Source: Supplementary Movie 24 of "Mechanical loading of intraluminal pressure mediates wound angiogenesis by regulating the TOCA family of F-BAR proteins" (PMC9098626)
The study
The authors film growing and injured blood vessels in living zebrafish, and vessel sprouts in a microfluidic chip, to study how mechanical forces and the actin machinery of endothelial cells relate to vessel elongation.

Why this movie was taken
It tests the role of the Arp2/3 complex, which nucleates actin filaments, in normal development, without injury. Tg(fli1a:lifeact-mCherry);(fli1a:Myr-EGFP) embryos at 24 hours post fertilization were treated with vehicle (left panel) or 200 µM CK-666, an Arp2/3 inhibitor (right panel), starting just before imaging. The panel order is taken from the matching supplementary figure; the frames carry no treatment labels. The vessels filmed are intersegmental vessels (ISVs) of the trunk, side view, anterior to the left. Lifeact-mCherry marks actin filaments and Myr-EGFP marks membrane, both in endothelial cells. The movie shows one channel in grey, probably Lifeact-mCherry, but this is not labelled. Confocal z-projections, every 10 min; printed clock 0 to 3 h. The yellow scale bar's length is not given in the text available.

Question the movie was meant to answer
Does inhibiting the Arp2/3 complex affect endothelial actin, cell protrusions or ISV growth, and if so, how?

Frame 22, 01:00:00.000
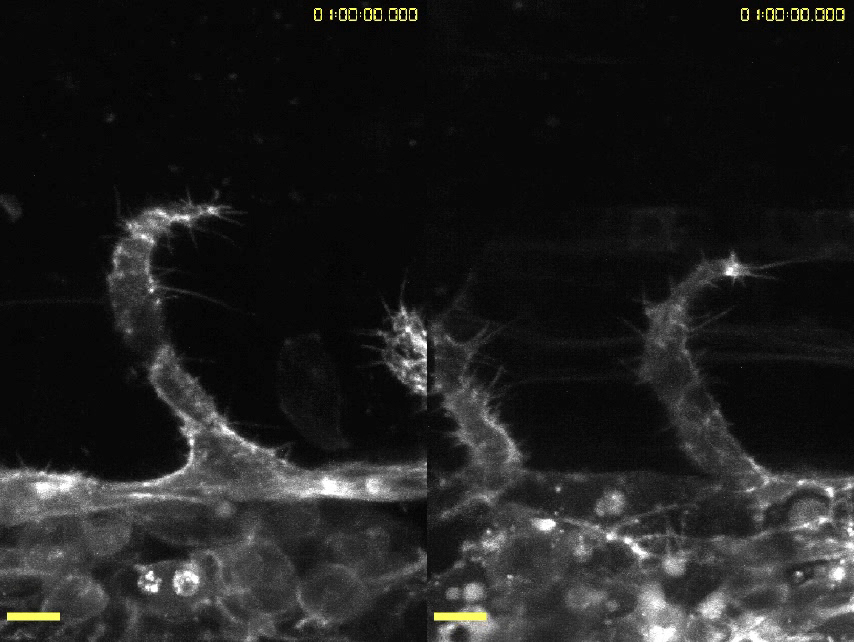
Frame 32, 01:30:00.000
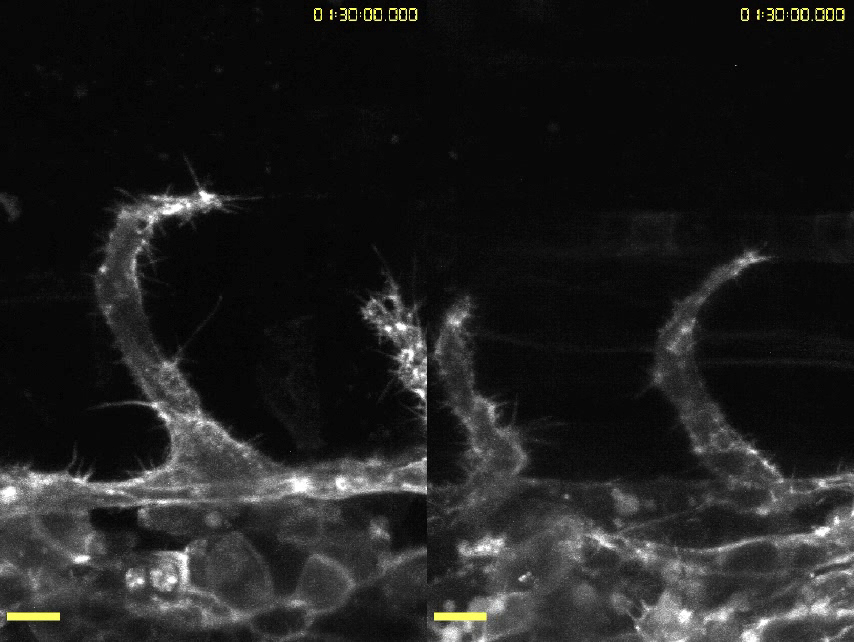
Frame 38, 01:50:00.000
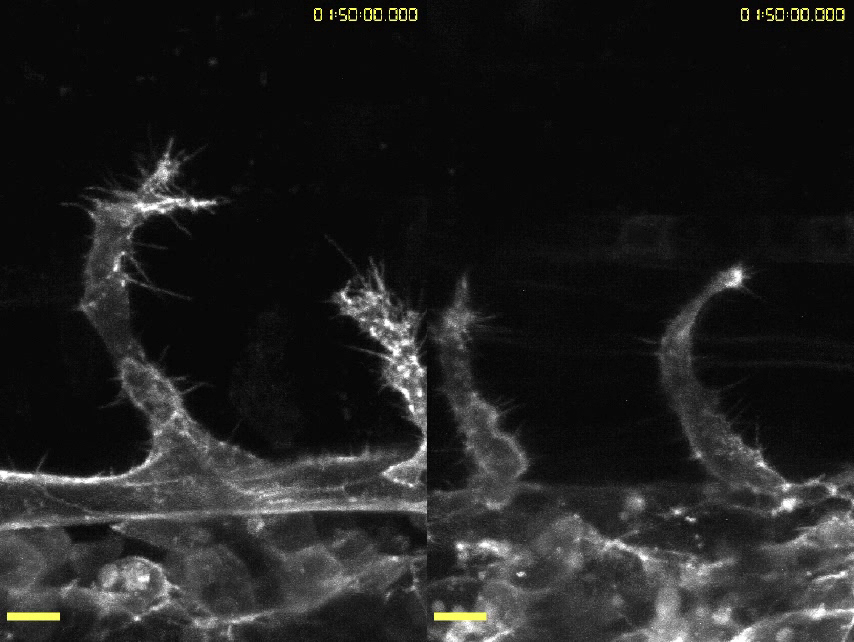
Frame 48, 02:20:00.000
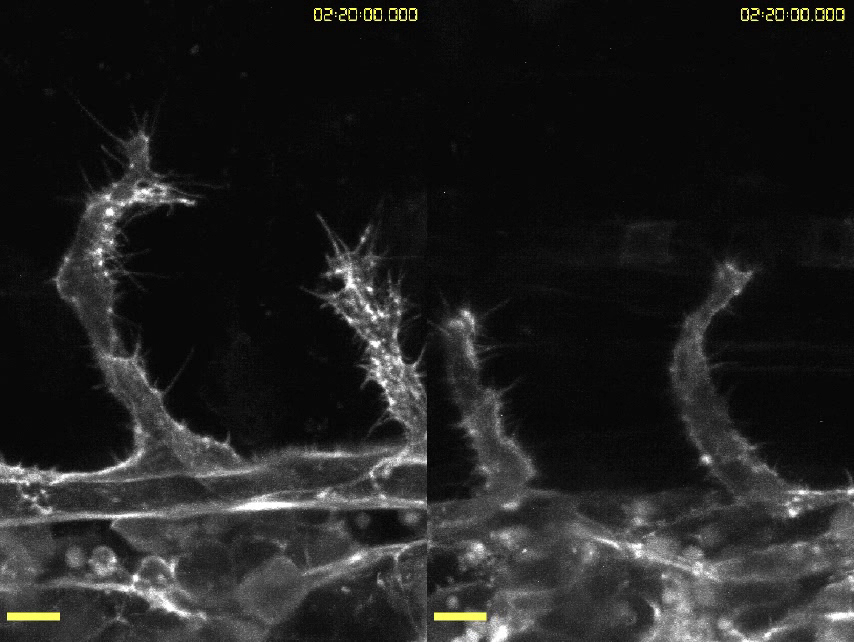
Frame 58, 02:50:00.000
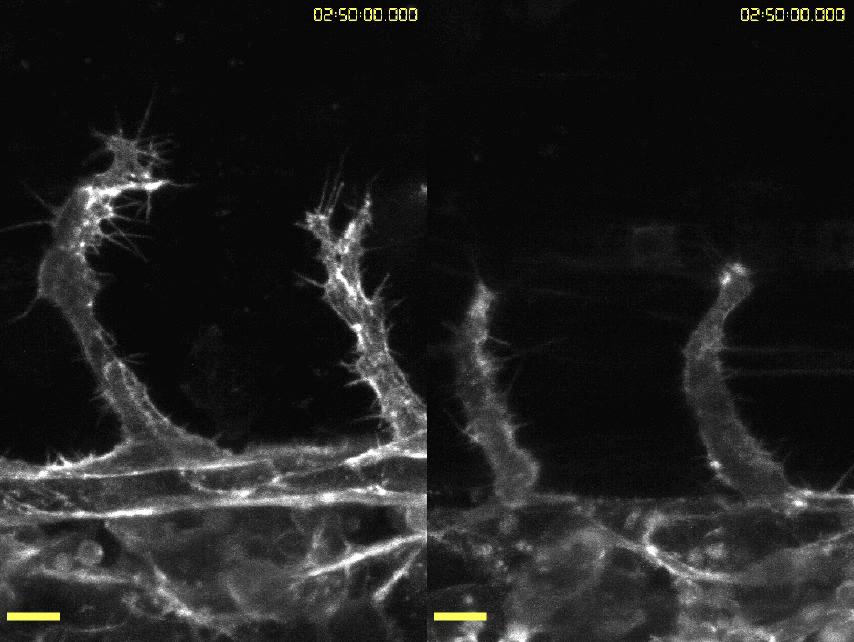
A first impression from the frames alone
The aorta changes within about 20 minutes from a narrow band packed with bright bodies to a wide, clear tube with lengthwise actin lines. Seen: bright rounded bodies sit in the narrow aortic band until 1:30; at 1:40 a darker interior appears with a few bodies left; by 1:50 they are gone and the walls are sharp and farther apart, which persists to 3:00. Known: the aortic lumen opens and circulation begins at about this age. Inference: onset or strengthening of flow could flush the bodies out and inflate the vessel, while the lines could be elongated cell borders or load-bearing cables. No equally clear opening is seen in the CK-666 embryo, but its aorta is poorly resolved, so a drug effect cannot be inferred.

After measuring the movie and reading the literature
Main trunk artery of one embryo opens abruptly
In one untreated fish embryo about a day old, cell-like bodies that had sat still in the narrow main trunk artery for about 90 minutes disappeared within 20 minutes, while the parts of the artery that could be measured became up to about twice as deep; blood flow is the likely but untested cause.

What would settle the cause is missing: no blood tracer, heartbeat record, z-slices or stopped-heart embryo. The change itself is real, in one vehicle embryo out of four embryos examined.

For about 90 minutes the aorta in this embryo is a bright band holding round, actin-rich bodies. They are not flowing: the one pair that could be followed keeps a spacing of 41-46 pixels and shifts roughly with the tissue. At 100 minutes the lower wall is lower and one body lies in a wider space; at 110 minutes no large body remains. I measured wall separation in seven blocks that follow the tissue. Both walls are readable before and after in three. Two at least double (3.6 to 7.2 µm, 2.6 to 6.4 µm); the third widens only 1.4 times (6.0 to 8.7 µm). Three blocks on the right cannot be given a ratio because bodies fill the band. Six of seven kymographs show a sharp step, one a gradual change.

Some measurements go against a simple story. The left end already had a dim space about 45 pixels deep by 40-70 minutes, so the aorta was not collapsed everywhere. Bright area was falling from 30 minutes. The upper edge keeps rising after the step. Focus is fairly steady (sharpness changes by about 9% in the sprout and 5% in deep tissue), but deep tissue brightens and shifts, so a small depth change is possible.

The most likely cause is flow or pressure reaching this segment and sweeping out loose cells. The age fits, and embryos without heartbeat have a collapsed aorta. A heart recovering from the stronger mounting anaesthetic would look the same. Opening by the endothelium itself remains possible. The lengthwise lines are probably borders of elongated cells; nothing here shows that they bear load.

It did not repeat in Movies 23 and 26, though neither is a fair test. The CK-666 embryo already has a wide dark space at time 0, so no drug effect can be read.

I found no report of it in the source paper: Supplementary Fig. 13b shows this embryo but crops the aorta, and its plots concern sprouts; Fig. 5 shows injured vessels at 3 days. The nearest paper I opened already ties aortic width to heartbeat. What is left is the tempo, in a single embryo: an expected developmental step, worth a note rather than a finding.

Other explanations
(1) Heartbeat recovering from mounting anaesthesia (0.032-0.064% tricaine, then 0.016%) rather than first flow: 0.25, counted inside the 0.7. (2) Flow-independent opening by endothelial shape change or fluid, bodies leaving passively: 0.18; for it, the already wide left end and the slow earlier loss of bright area; against it, near-simultaneous clearing. (3) Change of imaged depth: 0.09. Test run: sharpness 90 to 110 min is 0.151 to 0.164 in the sprout and 0.076 to 0.072 in the deep tissue; sprout brightness 23.7 to 23.1; sprout vertical drift 0.6 px. Against this, deep brightness rose from 63.2 at 100 min to 78.6 at 120 and the deep window moved 16 px sideways at 110 and again at 120, so tissue rearrangement or a small depth change is not excluded. (4) Bodies outside the lumen that walk off: 0.03. (5) CK-666 prevents opening: cannot tell; that panel already has a dark space roughly 60 px deep at time 0 and a round body near x = 630 for about 2 h (read by eye).

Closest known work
Nearest: PMC10798624 (opened): tnnt2 morphants without heartbeat have a collapsed, much narrower aorta (28 and 48 hpf). Same: aortic width depends on circulation. Differs: fixed stages, no filmed opening, no clearing of bodies. PMC9098626, the source (opened): diameter follows flow arrest and restart, in injured ISVs at 3 dpf. PMC12756422 (opened): reduced flow and smaller aorta and vein at 30 hpf in swell1 mutants; treats 21-24 hpf as just before circulation; no filmed opening in the passages read. PMC11441982 (opened): aortic and venous lumens at 24 hpf in akt mutants; no flow onset in the passages read. PMC4338030 (abstract only): aortic lumen formation from cords in Xenopus. From memory, not found by search and so untested: a 2010 report of metalloprotease-dependent release of blood cells at onset of circulation in zebrafish. Left as new: only the tempo, in one embryo, in an actin channel.

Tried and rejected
Automatic outer-edge width: unstable before 100 min. Fixed-column ridges: replaced by columns that follow the tissue, which lowered the ratio in one place from 2.5x to 2.0x. Blob count: late wall actin counts as blobs. Duplicate frames: no effect. Focus: mostly but not wholly excluded. The claim that the whole visible aorta was collapsed: dropped, the left end was already wide. A CK-666 effect: untestable with one embryo. Repeats: not found.

